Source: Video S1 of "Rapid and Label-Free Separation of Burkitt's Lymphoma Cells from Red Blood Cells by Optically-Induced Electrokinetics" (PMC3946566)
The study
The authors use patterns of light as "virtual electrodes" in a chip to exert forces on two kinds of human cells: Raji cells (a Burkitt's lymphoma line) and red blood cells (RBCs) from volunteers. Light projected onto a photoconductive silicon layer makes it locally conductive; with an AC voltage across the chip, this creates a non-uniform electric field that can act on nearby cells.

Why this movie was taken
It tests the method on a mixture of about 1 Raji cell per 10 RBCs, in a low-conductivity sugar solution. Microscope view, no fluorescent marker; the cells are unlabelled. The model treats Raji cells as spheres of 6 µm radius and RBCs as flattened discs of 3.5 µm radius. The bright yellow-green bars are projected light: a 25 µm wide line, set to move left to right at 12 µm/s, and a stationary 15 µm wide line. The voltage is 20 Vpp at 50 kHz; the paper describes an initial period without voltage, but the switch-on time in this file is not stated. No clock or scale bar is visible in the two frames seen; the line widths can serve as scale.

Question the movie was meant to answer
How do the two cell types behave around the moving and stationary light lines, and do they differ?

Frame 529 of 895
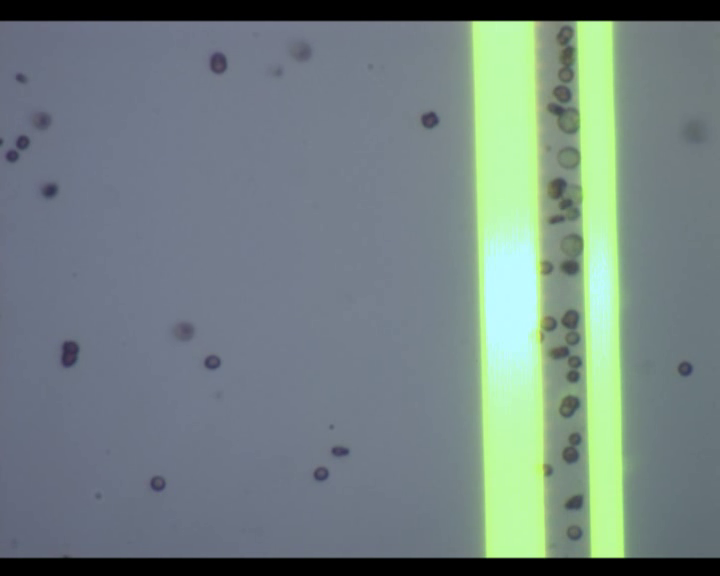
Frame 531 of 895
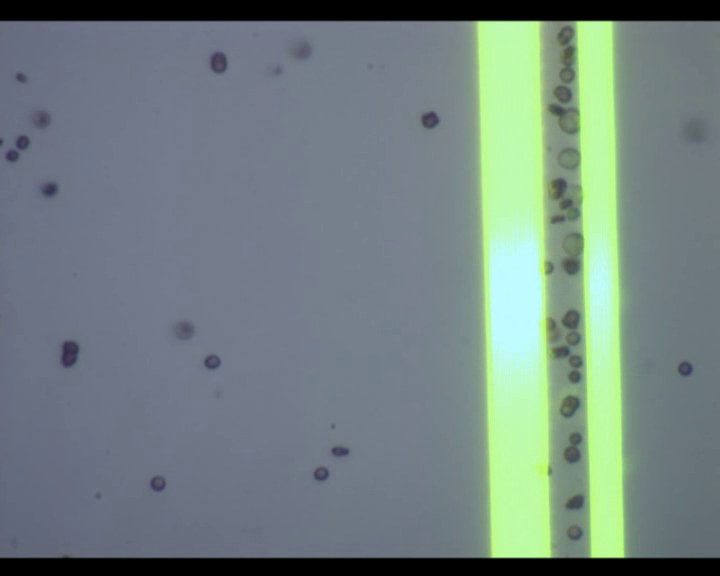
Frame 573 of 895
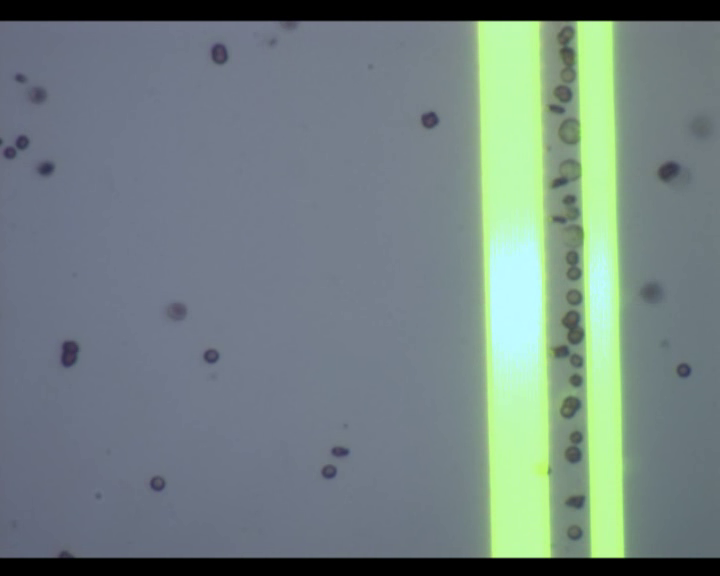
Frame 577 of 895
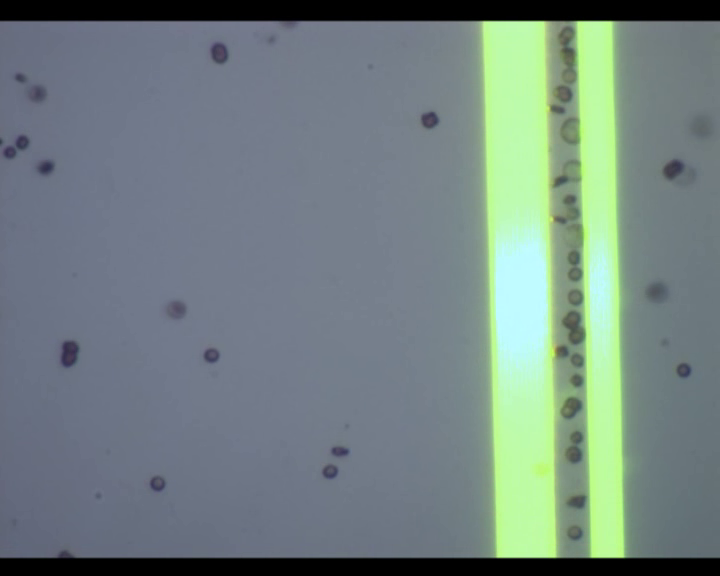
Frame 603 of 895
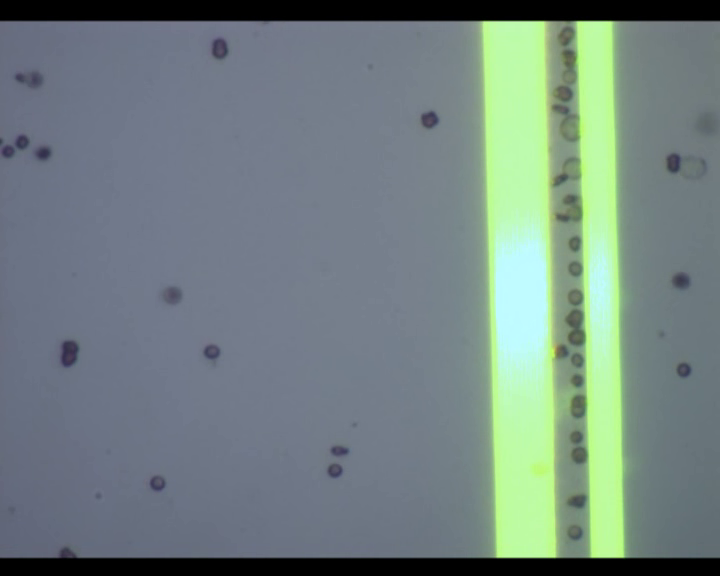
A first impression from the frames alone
Raji cells seem to cross the barrier in order of how altered they look, so leaking may let them through. Seen: the first Raji to cross (by frame 562) settles as a crisp outline near 588–603, then becomes a very faint ring by about 719–895. The second to yield is already fainter than its neighbours in the corridor and probably ends mottled. The last two cross by 639 and keep crisp rims. My notes explained crossing by lift. Another reading fits the order: at 50 kHz the intact insulating membrane causes the repulsion, so a permeabilised Raji would be repelled less, or even attracted, and could slide onto the line. The barrier would then fail because the cell's dielectric state changed. Inference: there are only four cells, defocus lowers contrast, and fading could follow crossing instead of preceding it.

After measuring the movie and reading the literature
Three of four tumour cells change; cause untested
In one movie, three of four tumour cells that passed over a line of light ended up pale, mottled or swollen, but only one had clearly faded beforehand and an unchanged cell also passed, so the movie does not show that leaking lets cells through.

The test that would decide this, dye entry timed against crossing, cannot be run on the files; nor is there a no-voltage control. What can be counted is appearance. In Video S1 four of four Raji cells pass the fixed light line. Three of four end altered; one does not.

C3, first to pass, has an outline 17-23% darker than background early on, 9-11% as soon as it can be measured beyond the line, and 6-8% at the end. A red cell stuck to it stays sharp, so focus is not the reason. It was never crisp on the far side, contrary to the note. C4 probably becomes the mottled object. C2 is unchanged. C1, described as crisp, swells from about 10.5 to 12.4 px and loses about half its contrast. So the last to leave also deteriorates, and 'most altered first' does not hold as a rule; by exit C4 ties with C2. Two altered cells first in a set of four is a 1-in-6 event.

Did change come before crossing? For C4, yes on its far side: about 22% to 3-6% by frame 573, before it moves onto the line, more than C1 or C2, and it then lingers at the edge. For C3 the evidence is split: its upper arc is still 24-27% at frame 529, but its line-facing rim weakens from 507, more than C2's or C4's at that time, and red cells hide the rest. C1 may have begun to swell before leaving. These count against a pure 'damage after crossing' account.

Against leakage as the general route: C2 and one red cell cross without visible change, as do two S2 Raji apart from one turning lopsided. All emerge blurred and settle, which suggests lift, and afterwards they rest well away from the line. Lift itself is inferred.

I put squeezing and lift as the route at about 65%, leakage as the main route at about 15%, and leakage as a help for C4 at about 30%. Whether fading comes from the field or the sugar medium is open.

The paper describes the crossing but not the changed looks, though Fig 8d shows them. The nearest paper opened reports that dead monocytes respond weakly at 20 Vpp; what remains new is one uncommented movie with three altered cells. Next: a dye-exclusion movie during squeezing, and an equal-length run without voltage.

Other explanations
1) First reader's: leakage causes crossing. As the main route about 15%; as a help for C4 (perhaps C3) about 30%. For: C4's fade comes first and C4 hovers at the line edge about 583-607; C3's line-facing rim weakens early; a shell model has leakage raising Re K at 50 kHz, and subsequent ion loss moving it towards zero (it gives +0.14 for the intact 6 um cell where the paper plots about -0.15, so no force sign is claimed). Against: C2, one RBC and 2 S2 Raji cross without ghosting; the last to leave, C1, also deteriorates; cells do not collect on the line afterwards; chance order 1 in 6.
2) Pure defocus (about 8%): rejected for C3 after crossing by its sharp attached RBC, disfavoured for C1 by growing radius; explains exit blur and probably C2's brief weakening. Not excluded for pre-crossing readings.
3) Glare or overlap with the line: probable for part of C3's line-facing loss; about 10-15% as the full account of C4's far-side fade, which exceeds C1's and C2's in the same frames.
4) Cells failing in sugar medium regardless of crossing (about 20%): rims were alike at frame 1 (21-23%) and diverge later; no no-voltage control, so not separable from field damage.
Percentages concern different questions (route, cause of fading) and overlap.

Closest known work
Nearest: PMC5713632 (passages opened): U937 monocytes, 20 Vpp, 50 kHz-1 MHz; dead cells show very weak repulsion or none. Same: loss of viability weakens the force. Differs: 3D carbon electrodes and Trypan blue; in the passages read, no cell changing appearance while passing an optical line. Left as new: only the uncommented change in 3 of 4 Raji in this movie, one of them clearly beforehand.
PMC13305033 (passages opened): review; dead cells lose ions and respond differently; on-chip electroporation and lysis established.
PMC3988152 (passages opened): average viability in sucrose-dextrose; rupture at 1 kHz, 8 Vpp.
PMC3540069 (passages opened): same group's chip, self-rotation; no damage-crossing link in the passages read.
PMC6210972 (passages opened): hysteresis in MCF-7 response, not damage.
PMC6523307 (not opened; abstract): AC lysis of blood at 20 Vpp, 1 MHz.

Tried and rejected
The first tracker hopped onto RBCs and empty field (discarded). Frame-333 circles for C1 and C2 in a check are misplaced, and C4 circles at 691-895 are not usable as contrast. Several call-22 C3 circles at 415-529 are displaced by RBCs, so C3 there rests on a check. Sector fits are noisy: C2 values at 541-591 caught an RBC. The 12-angle readings depend on hand-placed centres. S2 rims are scattered because RBCs crowd the cell. No very small frame differences, so no duplicates found; jumps at 801-823 are the wide line moving back. My earlier statements that C3 was simply normal before crossing and that C1-C2 fully explain its line-side loss were too strong and are withdrawn. The tool-call limit is reached, so no further measurement could be added.

